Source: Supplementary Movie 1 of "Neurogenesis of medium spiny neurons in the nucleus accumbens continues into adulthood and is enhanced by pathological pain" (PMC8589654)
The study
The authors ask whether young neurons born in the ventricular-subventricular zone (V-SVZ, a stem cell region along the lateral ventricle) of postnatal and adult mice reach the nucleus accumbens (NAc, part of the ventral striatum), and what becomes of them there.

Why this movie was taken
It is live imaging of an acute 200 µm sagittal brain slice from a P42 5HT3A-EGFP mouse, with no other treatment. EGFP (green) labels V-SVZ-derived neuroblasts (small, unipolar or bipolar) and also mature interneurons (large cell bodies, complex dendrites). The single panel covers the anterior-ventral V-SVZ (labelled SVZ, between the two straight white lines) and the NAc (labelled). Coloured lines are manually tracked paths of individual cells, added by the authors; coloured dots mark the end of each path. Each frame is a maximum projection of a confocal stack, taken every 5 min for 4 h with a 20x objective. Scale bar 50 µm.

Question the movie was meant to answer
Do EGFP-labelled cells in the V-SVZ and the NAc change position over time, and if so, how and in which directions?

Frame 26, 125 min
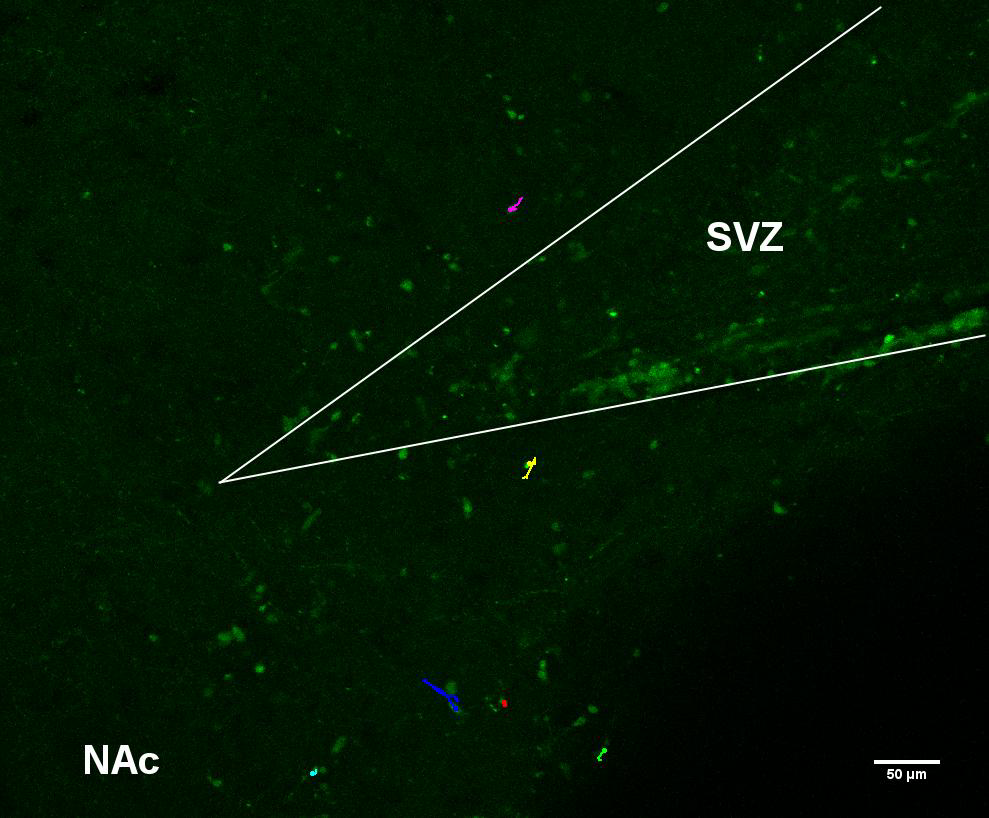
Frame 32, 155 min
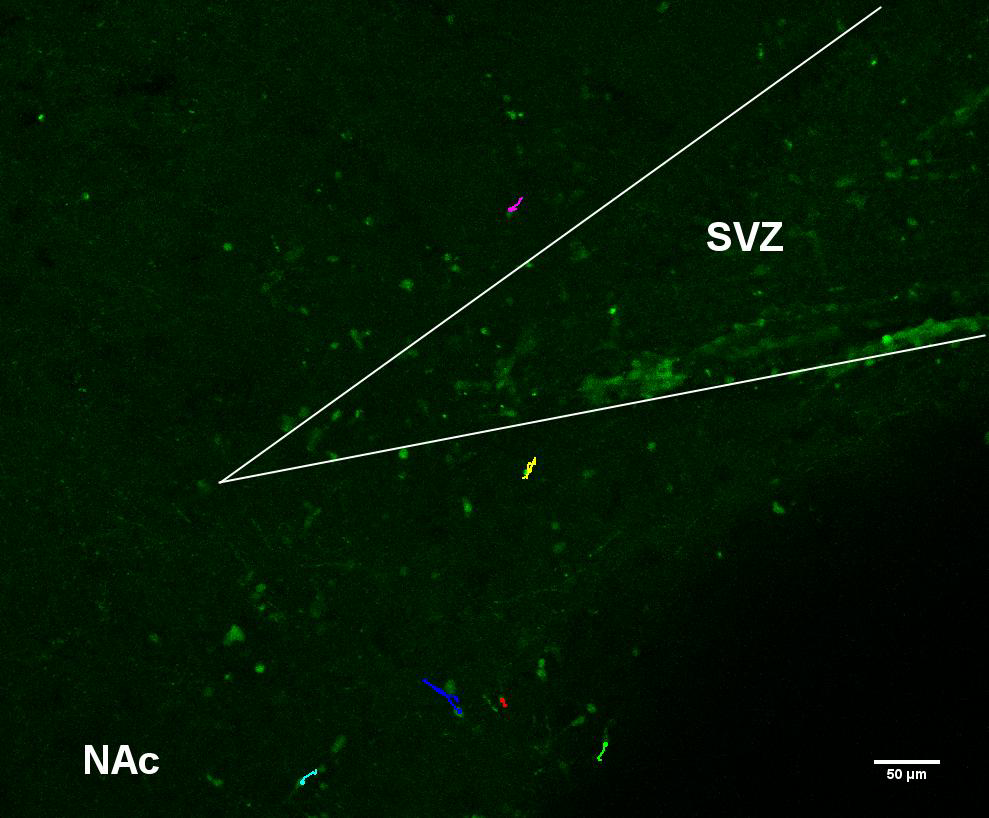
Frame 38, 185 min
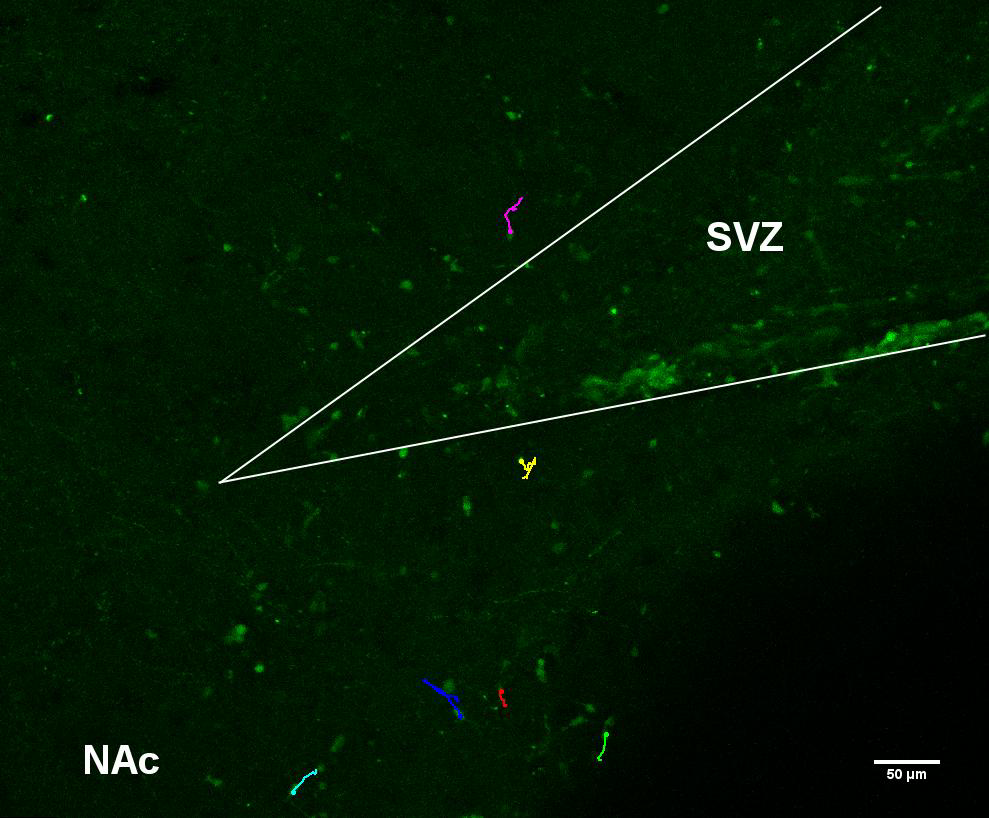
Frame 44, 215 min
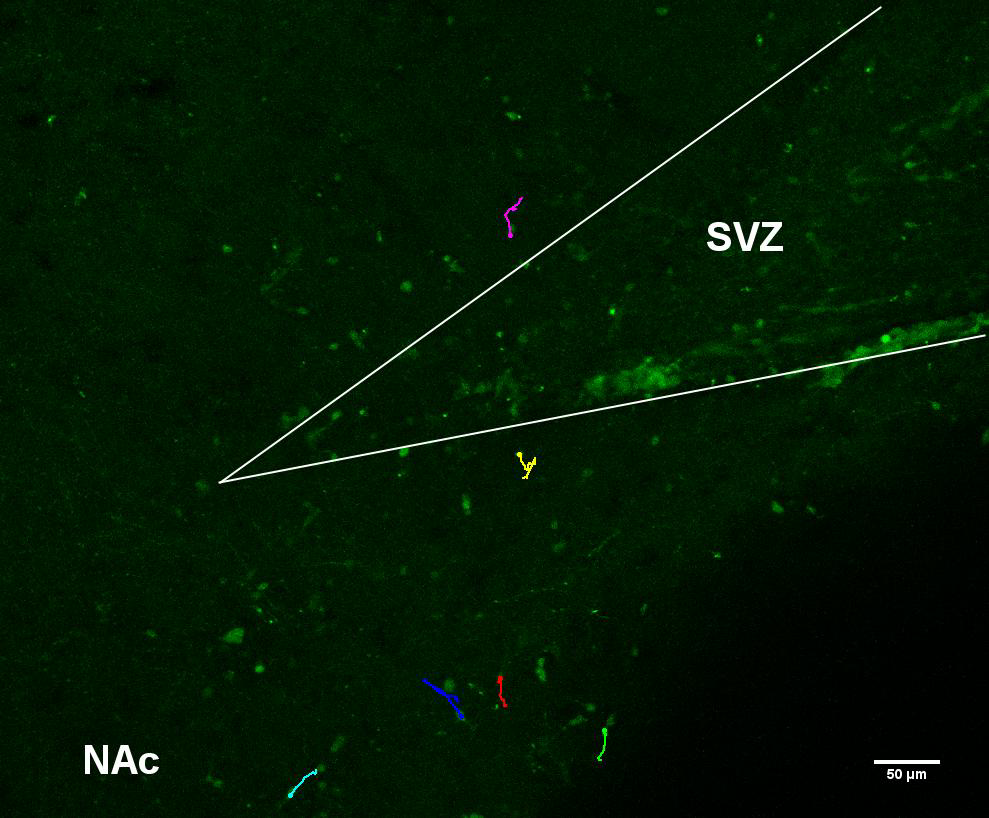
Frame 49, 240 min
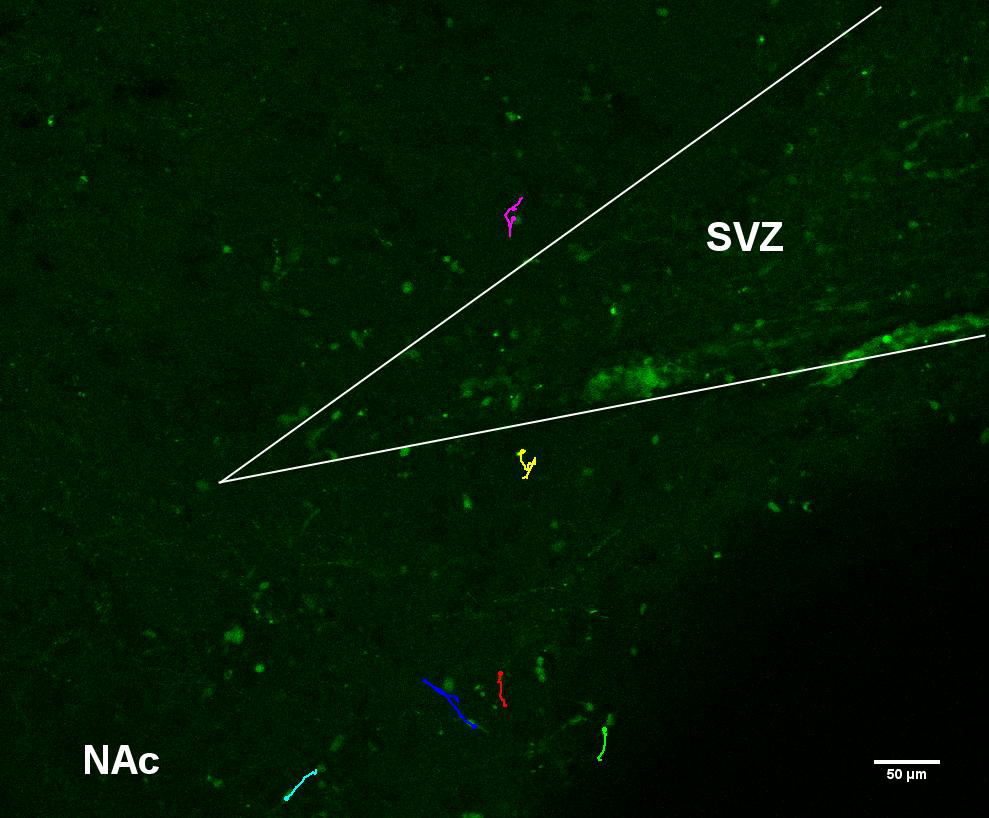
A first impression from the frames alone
Branched EGFP structure stands outside the border before the strand reaches it. Seen: a small branched EGFP-positive structure becomes distinct about 10 µm beyond the drawn border at about 165-170 min. It stays in place for roughly half an hour or more, and the strand joins it at about 205 min. The merged wedge then fills in, but its tip barely advances to 240 min. Inference: a stationary cell or branched process may act as a pioneer or foothold that followers reach, which differs from single cells simply leaving. Alternatives are a mature interneuron's dendrites, or a scaffold such as a vessel branch point outlined by processes.

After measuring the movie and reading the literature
Border outpost is probably the stream's own tip
In one brain slice, a small branched green structure that seemed to wait outside the stem-cell zone most likely slid out of the stream of young neurons itself, because green material from the stream already lay across the drawn border before the structure took shape.

What is missing comes first. There is one event in one slice, no depth data, no separate labelling of the structure and the strand, and no other time-lapse. Cell identity and cause are therefore untested.

Young neurons in the adult V-SVZ travel in chains, and some leave for the nucleus accumbens. The first reader saw a branched EGFP structure outside the drawn border before the strand arrived and suggested a pioneer.

The structure is real. In 7 of 7 frames 34-40 a patch reaches 21-24 px below the line, against 13-17 px in 7 of 7 frames 27-33, counting only pixels clear of the drawn line. A second bundle joins at frames 41-43, and signal in a fixed box reaches 65 from 30 while backgrounds rise about 2.

The claimed order is not supported. Material lies below the line in every earlier frame, and the strand is continuous with it in 11 of 14 frames 20-33, with interpolation under the line. After drift correction the structure traces back about 17 µm, from 61 µm at frame 27 to 44.6 at frame 36. This held in 24 of 24 settings on two paths but in only 4 of 12 on a path shifted toward the accumbens. Continuity also fails in frames 32-33, just before the stalk appears, and something touched the same site at frames 24-26. The strand's own front is thus the likeliest reading, about 0.7, not a proof. Its tip does not advance later; corrected for drift, it draws back about 5 µm.

Earlier, 2 cells used the same track toward the strand; their distances depend on the path setting. Cell B waited about 40 min, but 2-10 µm from where the later front stopped, so a shared pausing point is only a weak idea.

In the paper, Fig. 1e shows this field at 240 min with a bent outline that keeps the tip inside the avV-SVZ; the movie's straight line leaves it outside. 'Outside the border' therefore depends on the outline. The passages read report chains, pauses and individual exit, not this tip. Supplementary Figs 1, 2 and 6 add fixed-tissue context. The nearest opened work, PMC2780296, already reports exploratory movement in about a third of motile SVZ cells. What is left as new is this location, seen once.

Verdict: structure confirmed, order not confirmed, pioneer reading not supported, low interest.

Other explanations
1. Independent stationary pioneer that followers reach (first reader). For: from frame 36 it roughly holds position and a bundle meets it at 41-43; strand continuity is lost in frames 32-33; something reached the same site at frames 24-26. Against: material at the border precedes it and shifts outward; no sign that it redirects followers. About 0.1.
2. Mature interneuron or dendrite. For: branched look at frames 35-38; the site was also occupied at frames 24-26, so intermittent visibility is possible. Against: patch shallower in 7 of 7 frames 27-33 and apparent slide of about 17 µm. About 0.05.
3. Focus change or a deeper part of the strand coming into view. For: background rises about 8% late on; projection hides z. Against: smooth in-plane tracks in both directions. About 0.12 as main cause.
4. Fixed scaffold point (vessel or glia) where cells pause, an addition to the best reading. For: B waited about 40 min at 36-39 µm. Against: the later front sat at 40-47 µm (half-maximum), some 2-10 µm away; on the shifted path B's range is wider; no scaffold label. About 0.15.

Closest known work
Nearest opened: PMC2780296 (passages by keyword). Two-photon time-lapse of adult SVZ/RMS slices: about one third of motile cells show local exploratory movement, cells move within stable chains, and a movie caption notes several directions. Same: back-and-forth movement near a chain. Differs: not a strand tip at the NAc edge. Left as new: only this location and one event.
PMC8589654 (source, passages and figures opened): same slice; V-SVZ chains, pauses, exit; tip not described.
PMC12140228 (passages by keyword): model; chains form by contact, astrocyte confinement and adhesion; resting and moving phases; large clusters can stall. Differs: simulation, injury context.
PMC3558494, PMC8583928 (abstracts only, not opened): vessels as scaffolds.

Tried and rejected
Phase correlation locked onto the drawn lines and gave zero drift; replaced by template matching. Tracking of the dot failed late, when it merged with the foot. Thresholded front position was noisy before frame 33. My first statement that the strand was continuous up to the moment of detachment was too strong: frames 32-33 fail. My claim that the tip is fixed from frame 35 held in screen coordinates only; after drift correction it draws back about 5 µm by frame 48. The claim that cell B paused where the later front stopped was weakened.

